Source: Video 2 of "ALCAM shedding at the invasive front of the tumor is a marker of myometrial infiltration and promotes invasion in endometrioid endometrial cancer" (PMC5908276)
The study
The authors compare ALCAM in different tumour areas of patients, in a mouse model and in cultured cells. The cells are human Hec1A endometrial cancer cells overexpressing the transcription factor ETV5 (Hec1A-ETV5), transiently transfected with ALCAM constructs fused to mCherry.

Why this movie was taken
It belongs to a set comparing 3D aggregates with different ALCAM constructs; this one is probably full-length ALCAM-Cherry. Aggregates formed in suspension by orbital shaking for 22 h were laid at random on glass coverslips with fibronectin-coated stripes (200 µm in the paper's figure). Single-panel bright field, 10x air objective, 37 °C, followed for 36 h; about 40 frames. Cherry is not shown, so grey levels report only cell outlines and thickness. No scale bar or clock is visible.

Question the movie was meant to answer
How do the aggregates and their cells behave on fibronectin over time, and how do the cells move relative to one another?

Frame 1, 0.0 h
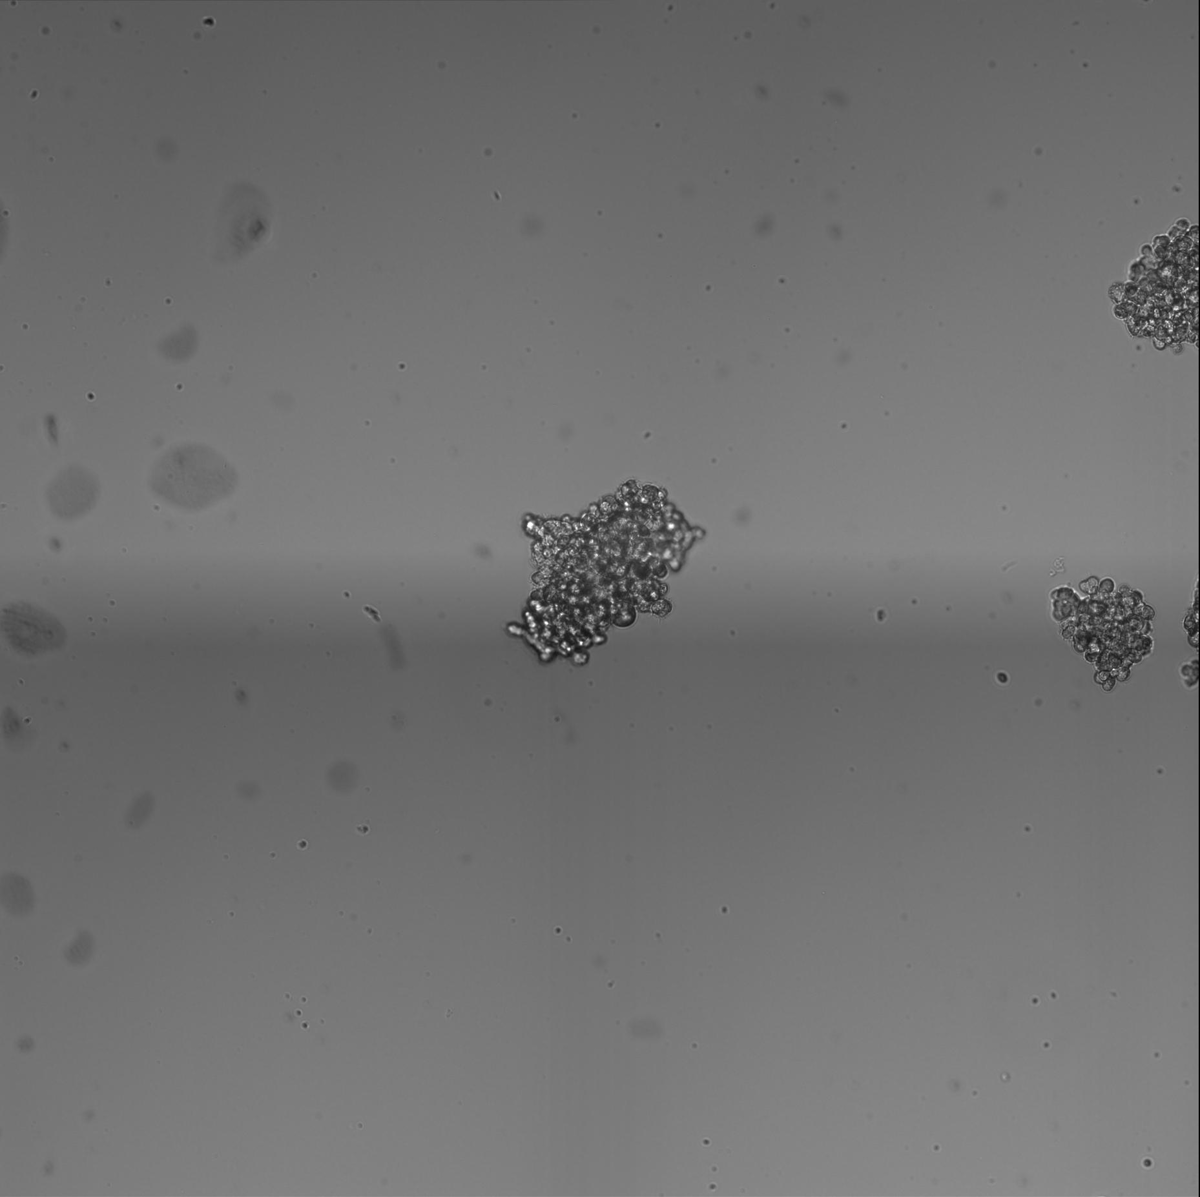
These are clusters of human endometrial cancer cells that have just exchanged suspension for a surface they can grip, and two kinds of adhesion now compete. Cell-cell adhesion holds each cluster together: cadherins do so in epithelial cells generally, and ALCAM adds contacts by binding ALCAM on neighbouring cells, its cytoplasmic tail connecting through adaptors to actin. Integrins, by contrast, bind fibronectin and let actin-driven protrusions pull cells outward. If substrate grip prevails, a cluster flattens and spreads; cohesion decides whether its cells advance as a sheet or scatter. ETV5 is known to push Hec1A cells toward a more migratory, mesenchymal-like state, so the movie probes whether ALCAM, probably full-length here, keeps them moving together.

At the start, cohesion dominates. The cells are still round and individually outlined, giving the clusters knobbly, grape-like borders, so they adhere without having compacted into smooth spheroids. The central aggregate is irregular, with pointed corners and short projecting rows of cells, probably inherited from how it assembled during shaking. No lamellae or flattened cells surround any cluster, and almost no single cells lie between them, so spreading has not visibly begun. The fibronectin stripes cannot be identified; the broad shaded band is probably uneven illumination.

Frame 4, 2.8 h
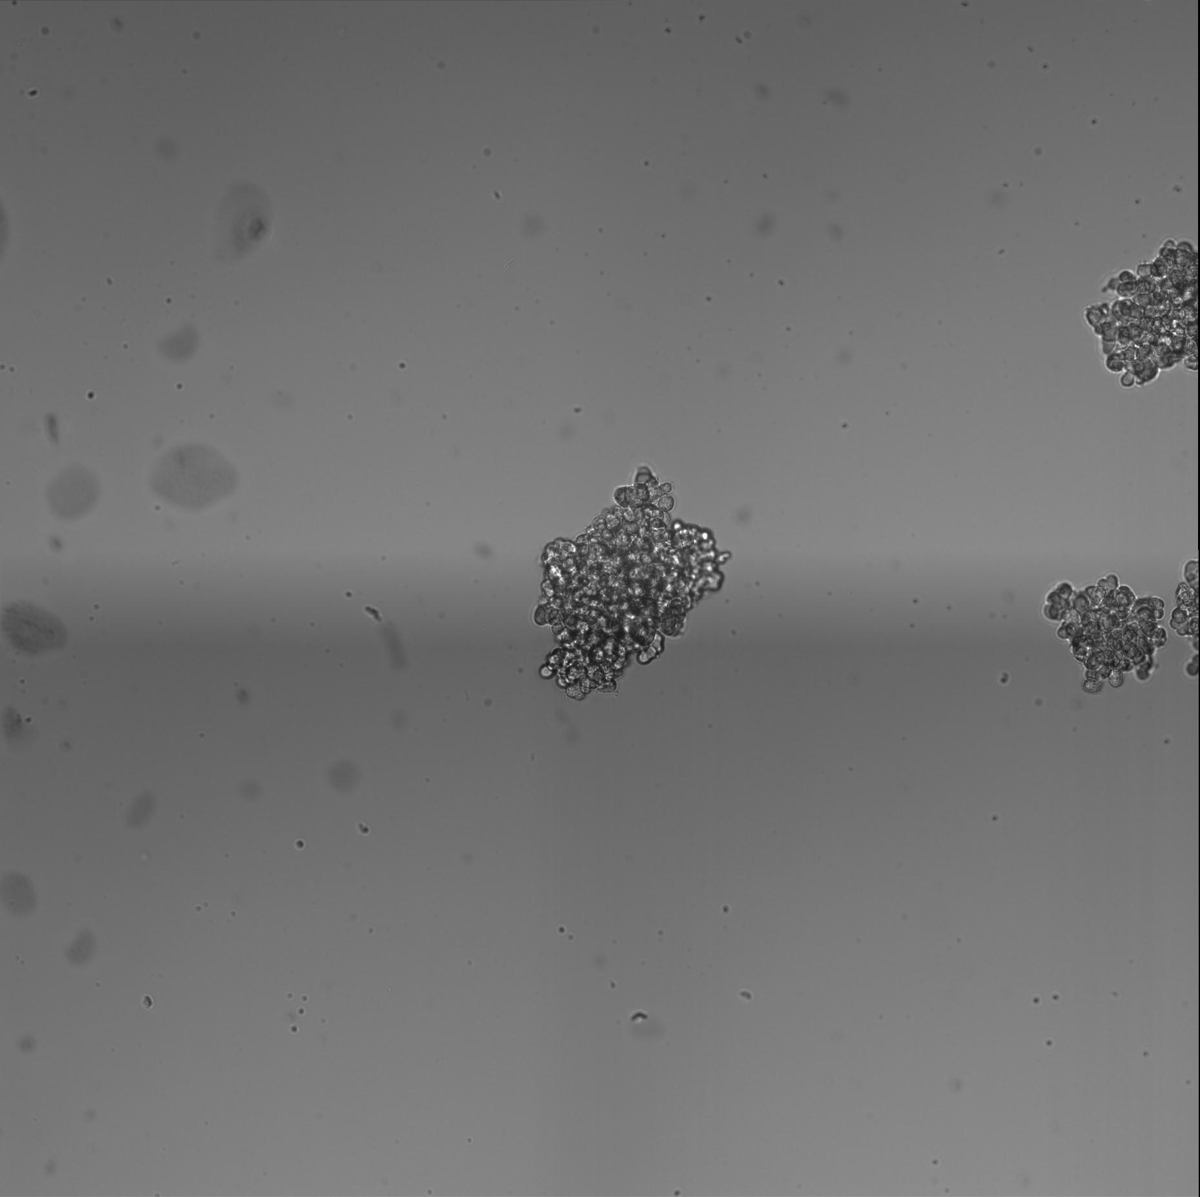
The aggregates are settling onto the substrate and rearranging while still holding together. In the central one, the short row of cells at its lower left is drawn in within the first hour and the pointed upper-left corner is blunted over about two hours, while the body becomes broader and fuller and a small group of cells comes to protrude from its upper end. Cells pulling on neighbours through cortical tension and cell-cell adhesion would draw in such projections; slumping of an overhanging, loosely packed cluster would look similar, and the sharper focus of many border cells hints at it. Not all projections are left over from assembly, though: a new short row juts from the lower right at 0.9 h and lies back against the body by 2.8 h, so the cluster already extends cells as well as retracting them.

The central and upper-right aggregates also shift by about one or two cell diameters against fixed marks on the coverslip, so their grip is probably still weak or local. Border cells remain round, with no clear lamellae, and none visibly escapes: this looks like settling and early contact, before integrin-driven spreading. The two neighbouring clusters at the right come almost into contact, but have not visibly fused.

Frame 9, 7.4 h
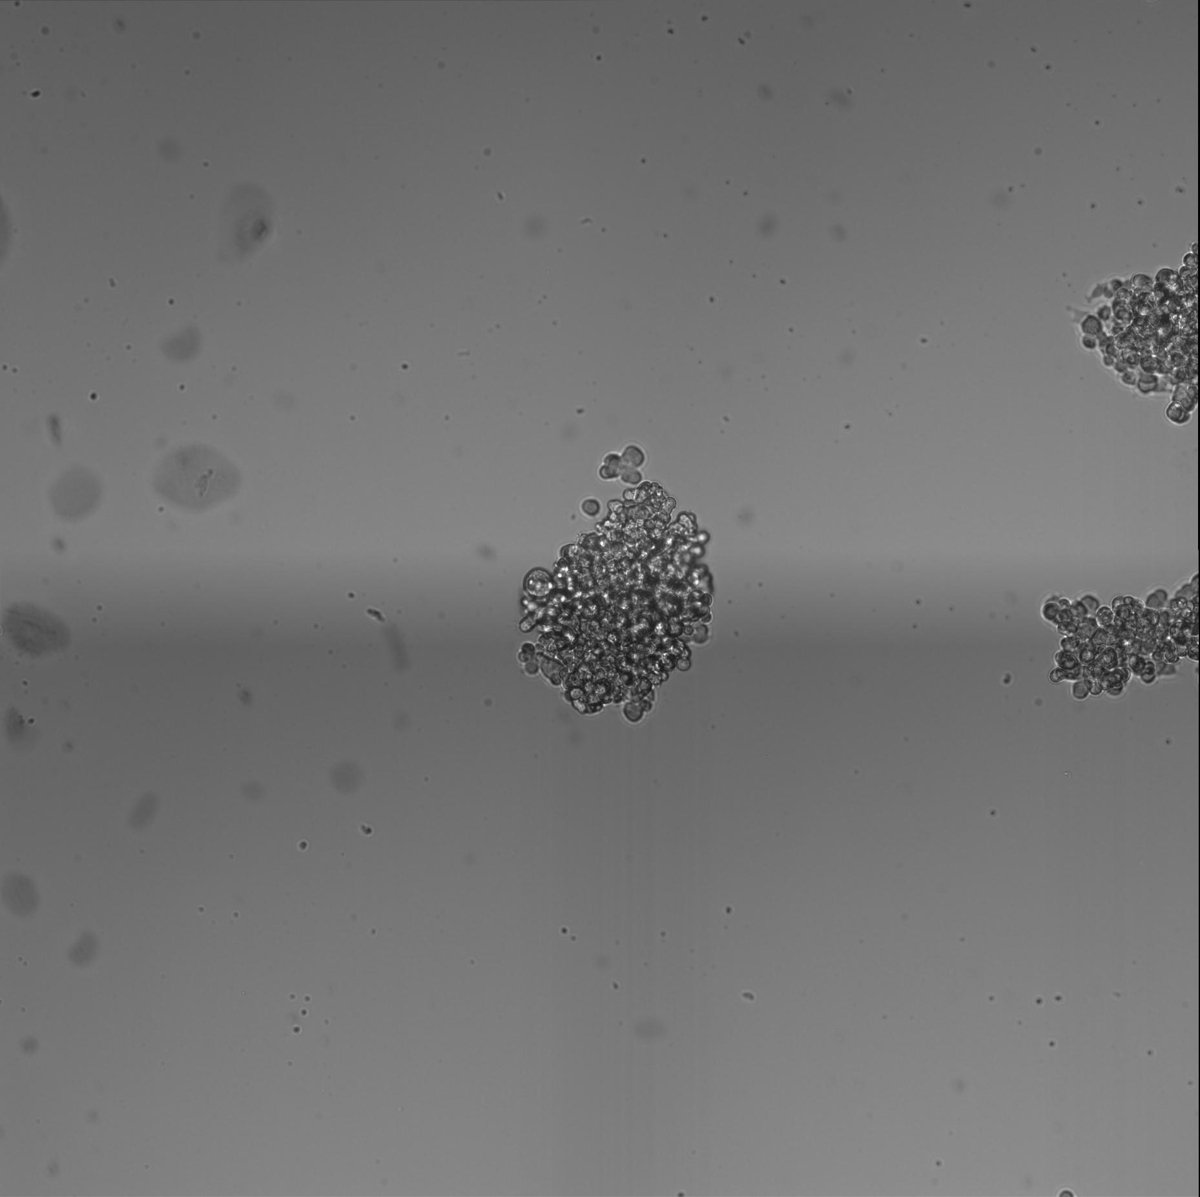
Cohesion now reshapes and joins the aggregates, while the first signs of substrate grip appear. The lower pair at the right touches by about 3.7 h, and by 7.4 h their cells form one continuous mass, so surface contacts still accept new partners. Homophilic adhesion by cadherins and ALCAM could do this, though bright field cannot separate their roles. The central aggregate draws in its lower-left tail and right corner; a point that forms on its left from about 4.6 h is also absorbed by 7.4 h. This repeated rounding favours active tension and cell rearrangement over slumping alone.

Cohesion is not complete. At the upper end of the central aggregate a flattened cell leads at 3.7 h, and by 4.6 h it and a few attached cells have moved about one cell diameter farther out and separated. The lead cell keeps a fine point facing away from the parent until 6.5 h, which looks like a brief, probably integrin-based attempt to migrate out. It does not last: by 7.4 h the group has rounded up into a few mutually attached cells, no farther out than before, with a single round cell from the border beside it. The upper-right aggregate extends thin, sheet- or finger-like processes from its left border, probably early integrin-based probing, but most border cells remain round and no spreading sheet has formed.

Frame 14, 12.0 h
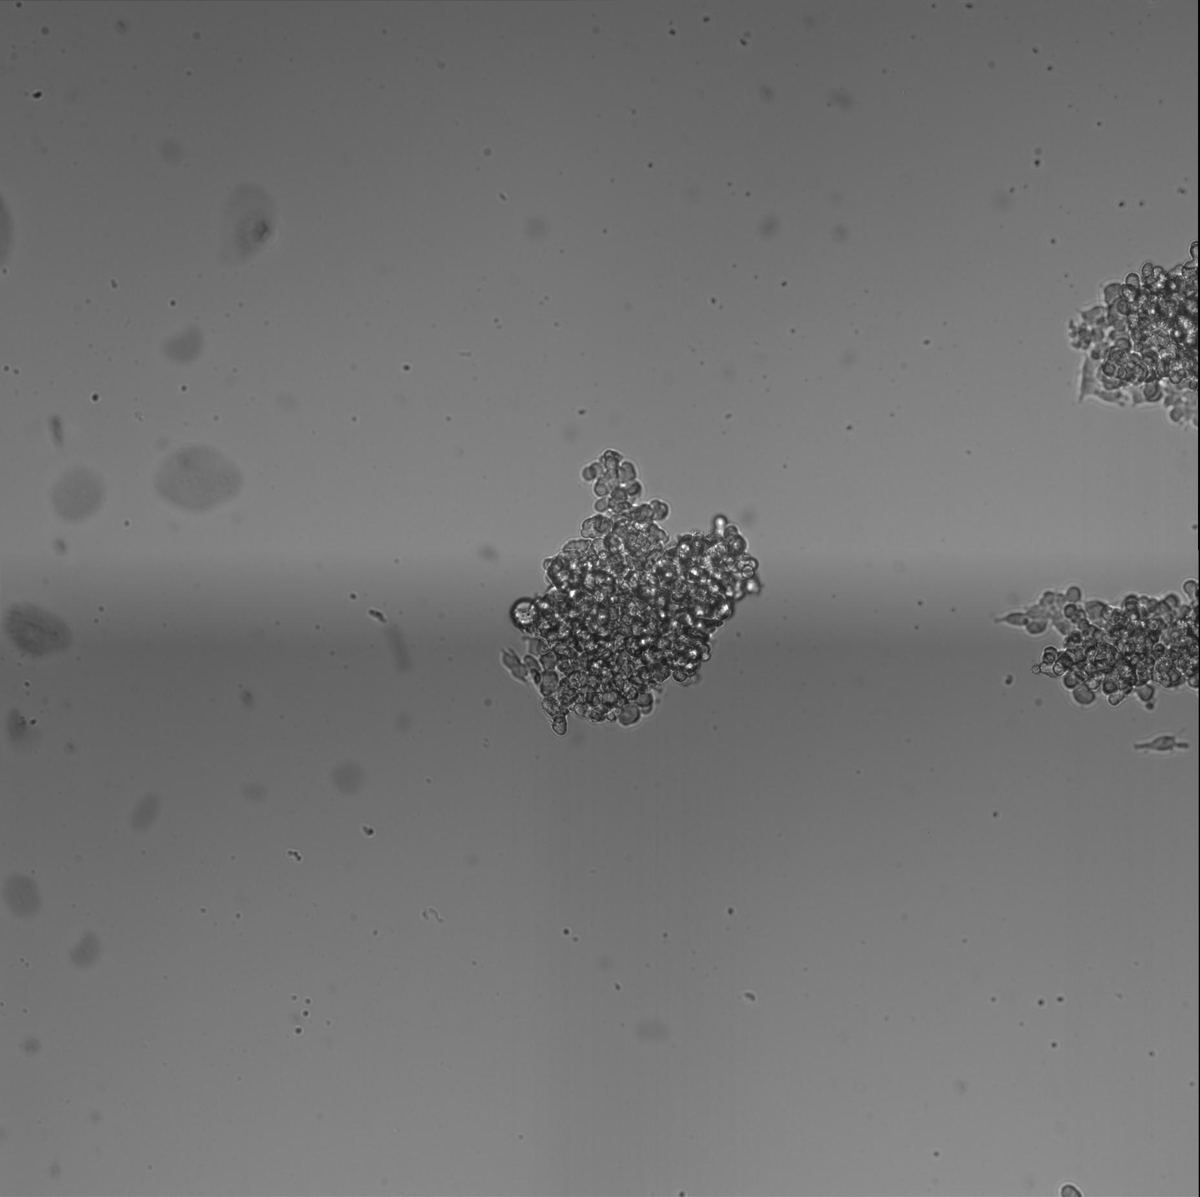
The balance now shifts toward substrate grip, though cohesion still sets how cells move out. From the lower-right aggregate, a lobe present by 9.2 h lengthens into a tapering group, and by 12 h a pointed cell leads rounder cells that stay attached behind it. This is probably integrin-anchored traction by the leader, passed back through cell-cell junctions. The upper-right aggregate flattens a thin, lamella-like skirt at its lower left, so its earlier processes do seem to have been the start of spreading.

Cohesion also fails locally. At 10.2 h a cell on the lower border of the lower-right aggregate stretches a process away from the mass; at 11.1 h a single cell lies just beyond that spot, and by 12 h it is spindle-shaped, showing attachment. It is probably the same cell, having pulled itself free, although the moment of release falls between frames.

The central aggregate lags, pushing out a lobe of round, refractile cells without lamellae, perhaps raised off the glass; only a few cells at its lower left and lower border elongate. Its small upper group, which had rounded up, is linked again from about 8.3 h by a column of cells, so that separation was reversible.

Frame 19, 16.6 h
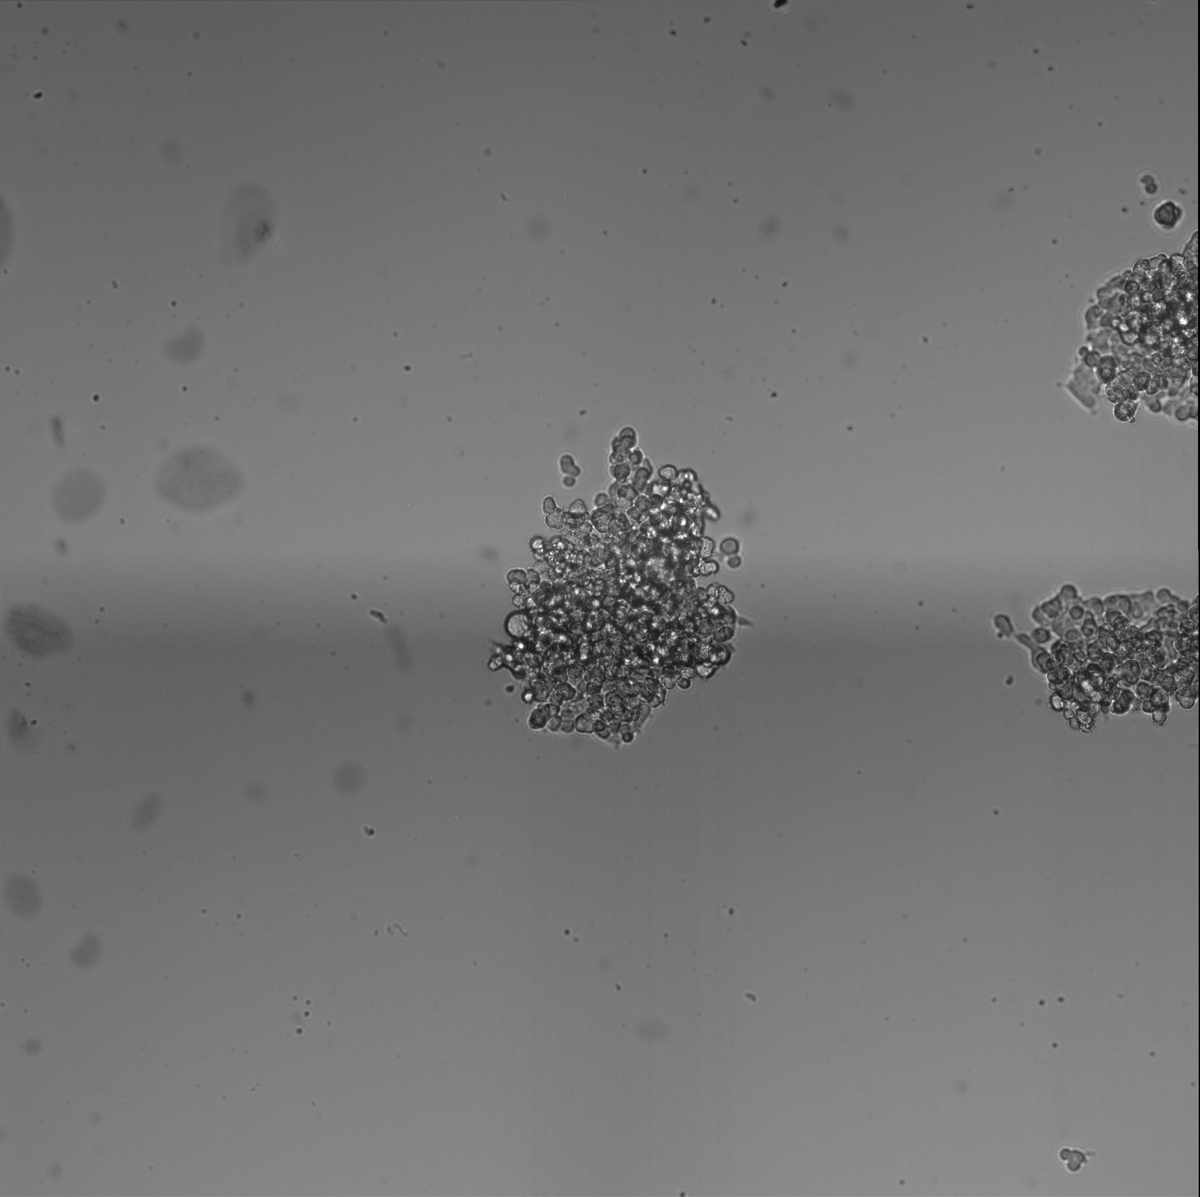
The contest between grip and cohesion now plays out cell by cell. At the lower-right aggregate, the leader holds its place until 13.8 h. By 14.8 h it stands alone and shortened, while the followers have drawn back into the border. A cell anchored by integrins while its neighbours contract would strain and break their junction this way. The separation is temporary: a border cell reaches out at 15.7 h, and by 16.6 h a slender bridge links them again. The leader has made almost no net advance, so this strand is probing and recoiling rather than migrating steadily.

The central aggregate loosens as its right lobe draws in and its upper part extends into a more open mass of round, refractile cells. A few cells are separate at both upper sides, but stay close. A pointed process persists on its right border from 14.8 h, suggesting grip is starting there too. The upper-right aggregate keeps its flattened skirt, with little further spreading, while the spindle-shaped cell leaves the view.

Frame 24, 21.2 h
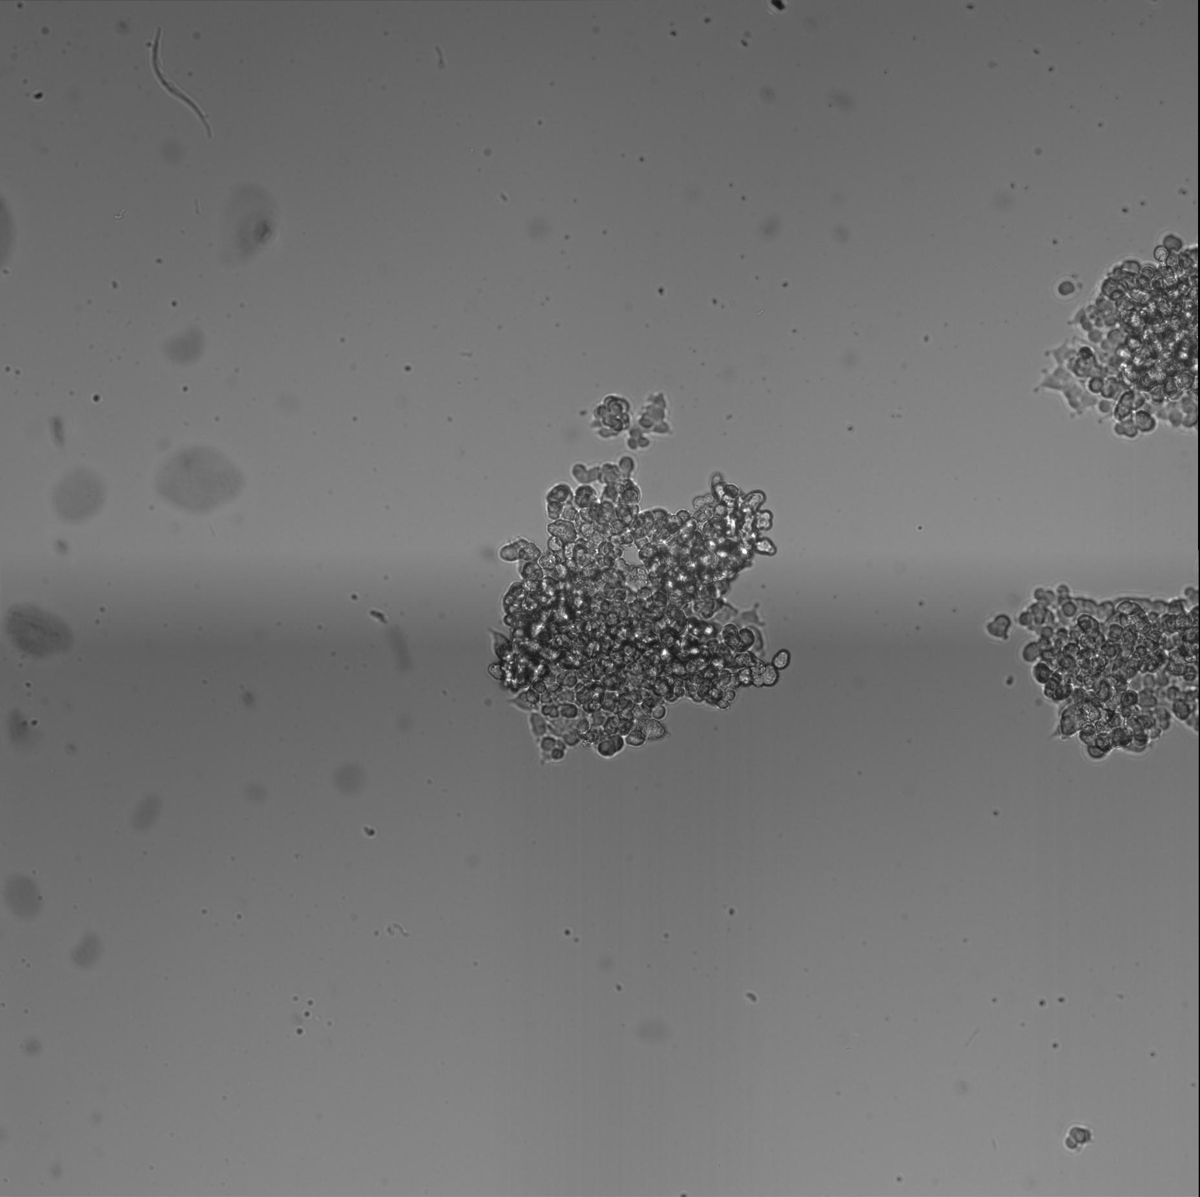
Grip now pulls the central aggregate apart from within, though its cells still leave mainly as groups. The upper column narrows and breaks between about 19.4 and 21.2 h, leaving two small clusters beyond the border: one still rounded, the other angular with pointed processes. The angular one looks anchored, so this separation probably involves traction as well as weak cohesion.

The upper-right lobe first rounds up, at 18.5 h, then splays into short rows of refractile cells by 21.2 h, while a cleft and a small gap open between it and the rest. Contraction pulling against local anchors could tear such gaps; loose packing would make this easier. Flattened, pointed cells now show in the notch below this lobe and along the lower border, where a tapered cell has held one spot at the lower left since 17.5 h.

The upper-right aggregate's skirt advances modestly, with several pointed corners. The lower-right aggregate broadens downward into a flatter mass, and the cells along its upper side flatten into a smooth, straight margin. A freely spreading sheet would be lobed, so this straight edge probably marks where adhesive fibronectin ends. Its leader loses its bridge by 17.5 h and stays almost in place, so following is still not sustained.

